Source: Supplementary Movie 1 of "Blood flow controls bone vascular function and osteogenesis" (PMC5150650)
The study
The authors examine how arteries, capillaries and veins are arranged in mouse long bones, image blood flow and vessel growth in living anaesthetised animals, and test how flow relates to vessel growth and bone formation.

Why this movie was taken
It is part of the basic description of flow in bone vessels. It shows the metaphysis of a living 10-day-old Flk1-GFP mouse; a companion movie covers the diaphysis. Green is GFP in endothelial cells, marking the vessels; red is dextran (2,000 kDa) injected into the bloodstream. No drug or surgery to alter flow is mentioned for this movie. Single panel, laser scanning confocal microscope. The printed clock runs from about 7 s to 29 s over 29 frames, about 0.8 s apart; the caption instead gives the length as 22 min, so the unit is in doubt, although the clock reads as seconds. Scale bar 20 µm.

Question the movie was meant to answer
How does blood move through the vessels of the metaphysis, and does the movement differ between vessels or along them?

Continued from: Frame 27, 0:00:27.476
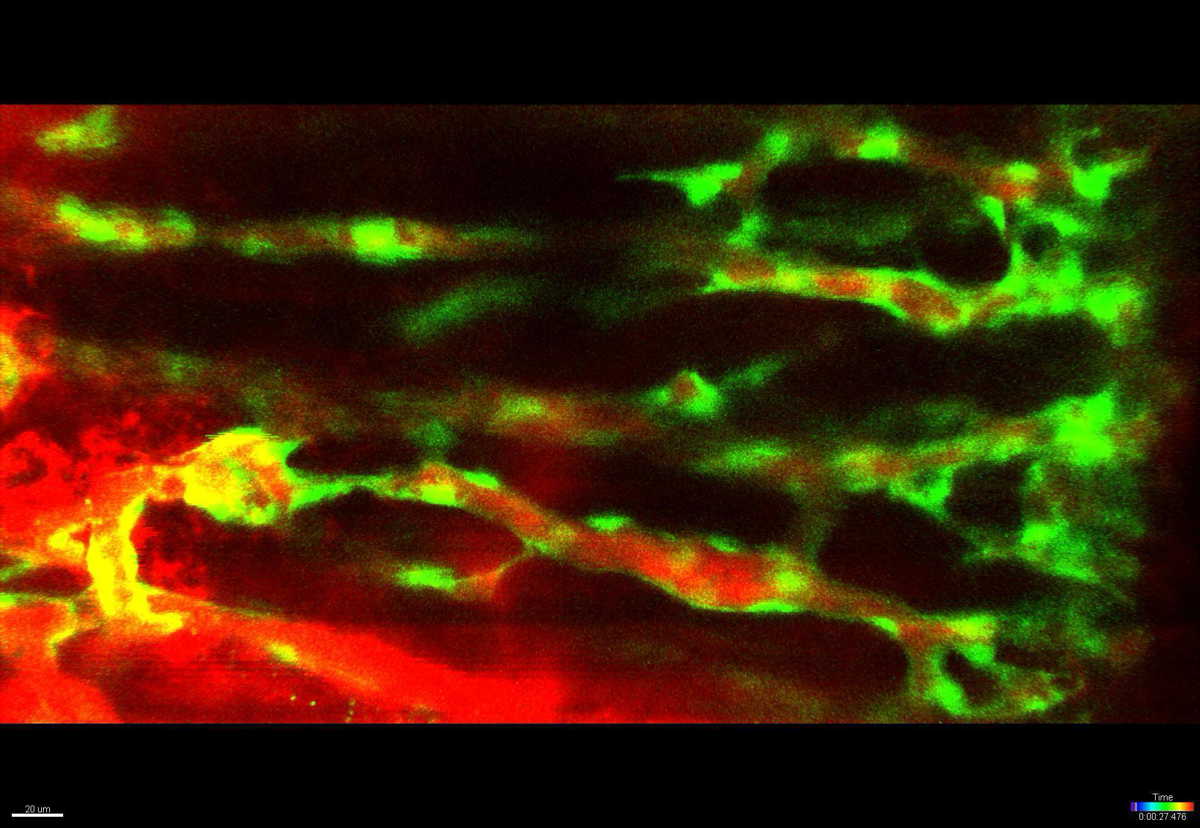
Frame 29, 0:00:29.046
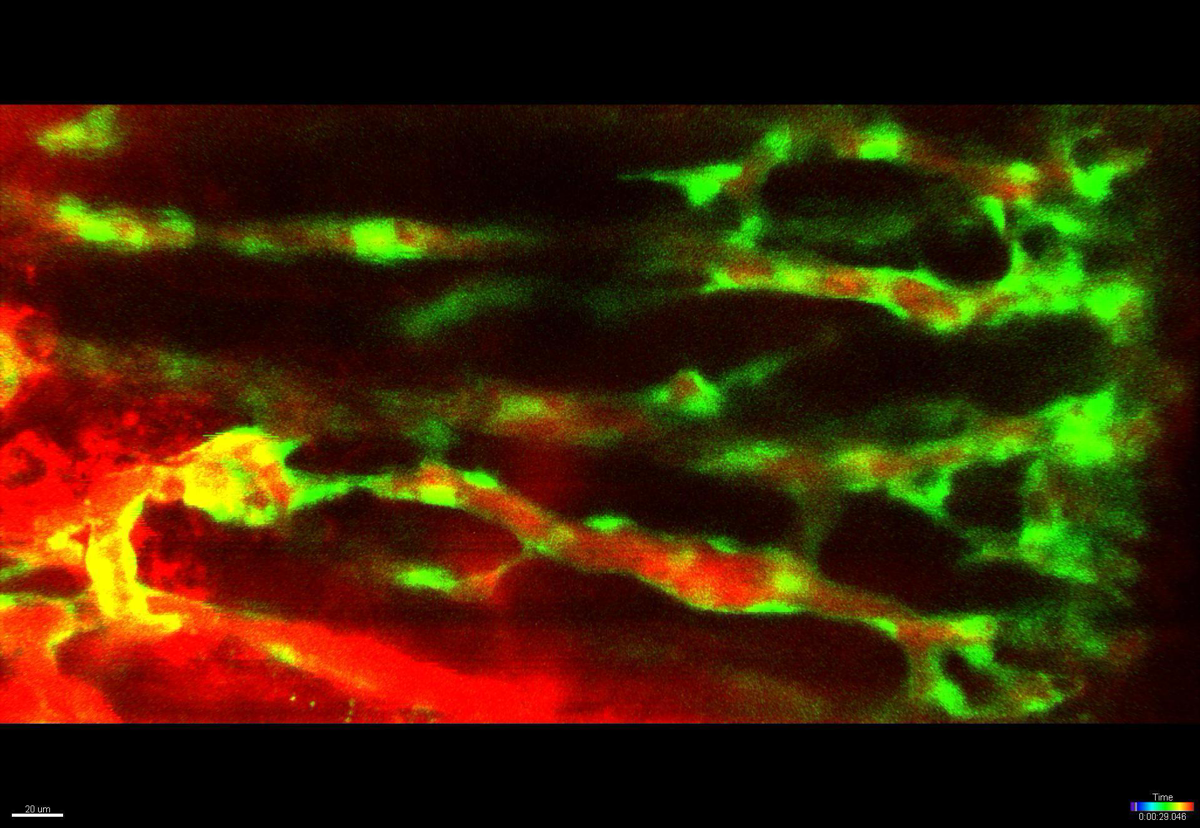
The metaphyseal network ends the 22 s watched with two streams of blood converging inside the widest column. The shadow in the narrow continuation moves back another 14 µm in 1.6 s, at about 9 µm/s, while a cell in the swollen part comes forward about 16 µm at about 10 µm/s. They end roughly 20 µm apart, on either side of the point where the cross-branch joins. That branch is the obvious outlet, but no cell is clearly seen leaving through it, so a vessel outside the focal plane remains possible.

Calibre alone would mislead here. The lumen narrows from about 21 µm to 11 µm toward the front, which predicts faster flow if all the blood continues, but the narrow part holds slow, reversed blood because flow is divided at the junction. Upstream, calibre does fit: cells probably cross the thin segment of about 5 µm at some 40 µm/s and slow to 5–15 µm/s in the wide part. The upper column's contents turn over every frame, and walls and buds do not remodel.

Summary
In the metaphysis, capillary columns bring blood close to the growth plate and are known from other work to end there in arches (PMC10937971). Flk1-GFP outlines their endothelium, the 2,000 kDa dextran marks plasma, and blood cells pass as dark shadows of about 4–7 µm. The columns were plasma-filled from 7 s, and no segment changed calibre or remodelled until 29 s. The blood inside them moved throughout.

In the widest column, cells travelled from the marrow side toward the front. A dense train crossed its swollen part from 7 to about 15 s, a plasma-rich gap followed at 14.9 s, and sparser cells came after. One was followed from 20 s to beyond 24 s. In the narrow continuation, cells moved frontward at about 14 s, hovered until about 18 s, and one ran back toward the marrow from 25.9 to 29.0 s. In the upper column the dextran was rearranged in every frame. Tissue gaps near the front stayed dark, giving no sign of fast leakage there.

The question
Blood moves as cells in plasma, and its movement differs along and between vessels. In the widest column it runs toward the front, probably at about 40 µm/s in the thin marrow-side segment and at about 15 falling to 5 µm/s as the lumen widens. Beyond the junction with the cross-branch it is slow and changes direction, so at the end two streams converge on that junction. The upper column's contents turn over within 0.8 s without a trackable direction, probably because flow is faster. The neighbouring column and cross-branch show almost no passing cells, but they are dim, so slow or cell-poor flow cannot be told from poor focus. Direction there and in the fork remains open.

All speeds assume that the clock reads seconds. The companion diaphysis movie has the same mismatch between a clock of about 29 s and a caption of 29 min, and small tissue shifts within single frames fit breathing or heartbeat, so seconds is likely.

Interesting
1. One unbroken lumen carries blood in opposite directions on either side of the cross-branch. The branch may drain both streams, or an unseen vessel may. I am confident of the opposing movement at the end, and unsure of the outlet. Imaging through depth with fast line scans on each limb would test this.

2. The widest column is fed through a thin, GFP-rich segment that carries blood cells. They slow as they enter the wide part, as conservation of flow would predict. I am confident of the slowing in the wide part and moderately sure of the speed in the thin segment, where few cells were matched. Faster imaging would settle it.

3. The share of cells in the stream changes within seconds: a dense train, a plasma gap, then single cells. Uneven splitting of cells at an upstream branch could cause this. I am confident of the pattern but not of the cause. Labelled red cells followed through the upstream branches would help.

4. At the marrow side, bright dextran spots keep their places while blood moves nearby. Perivascular phagocytes may hold tracer, or it may lie in slow sinusoids or have leaked. I am confident that they persist, but not of their cause. Macrophage and sinusoid markers, with imaging from the moment of injection, would separate these.

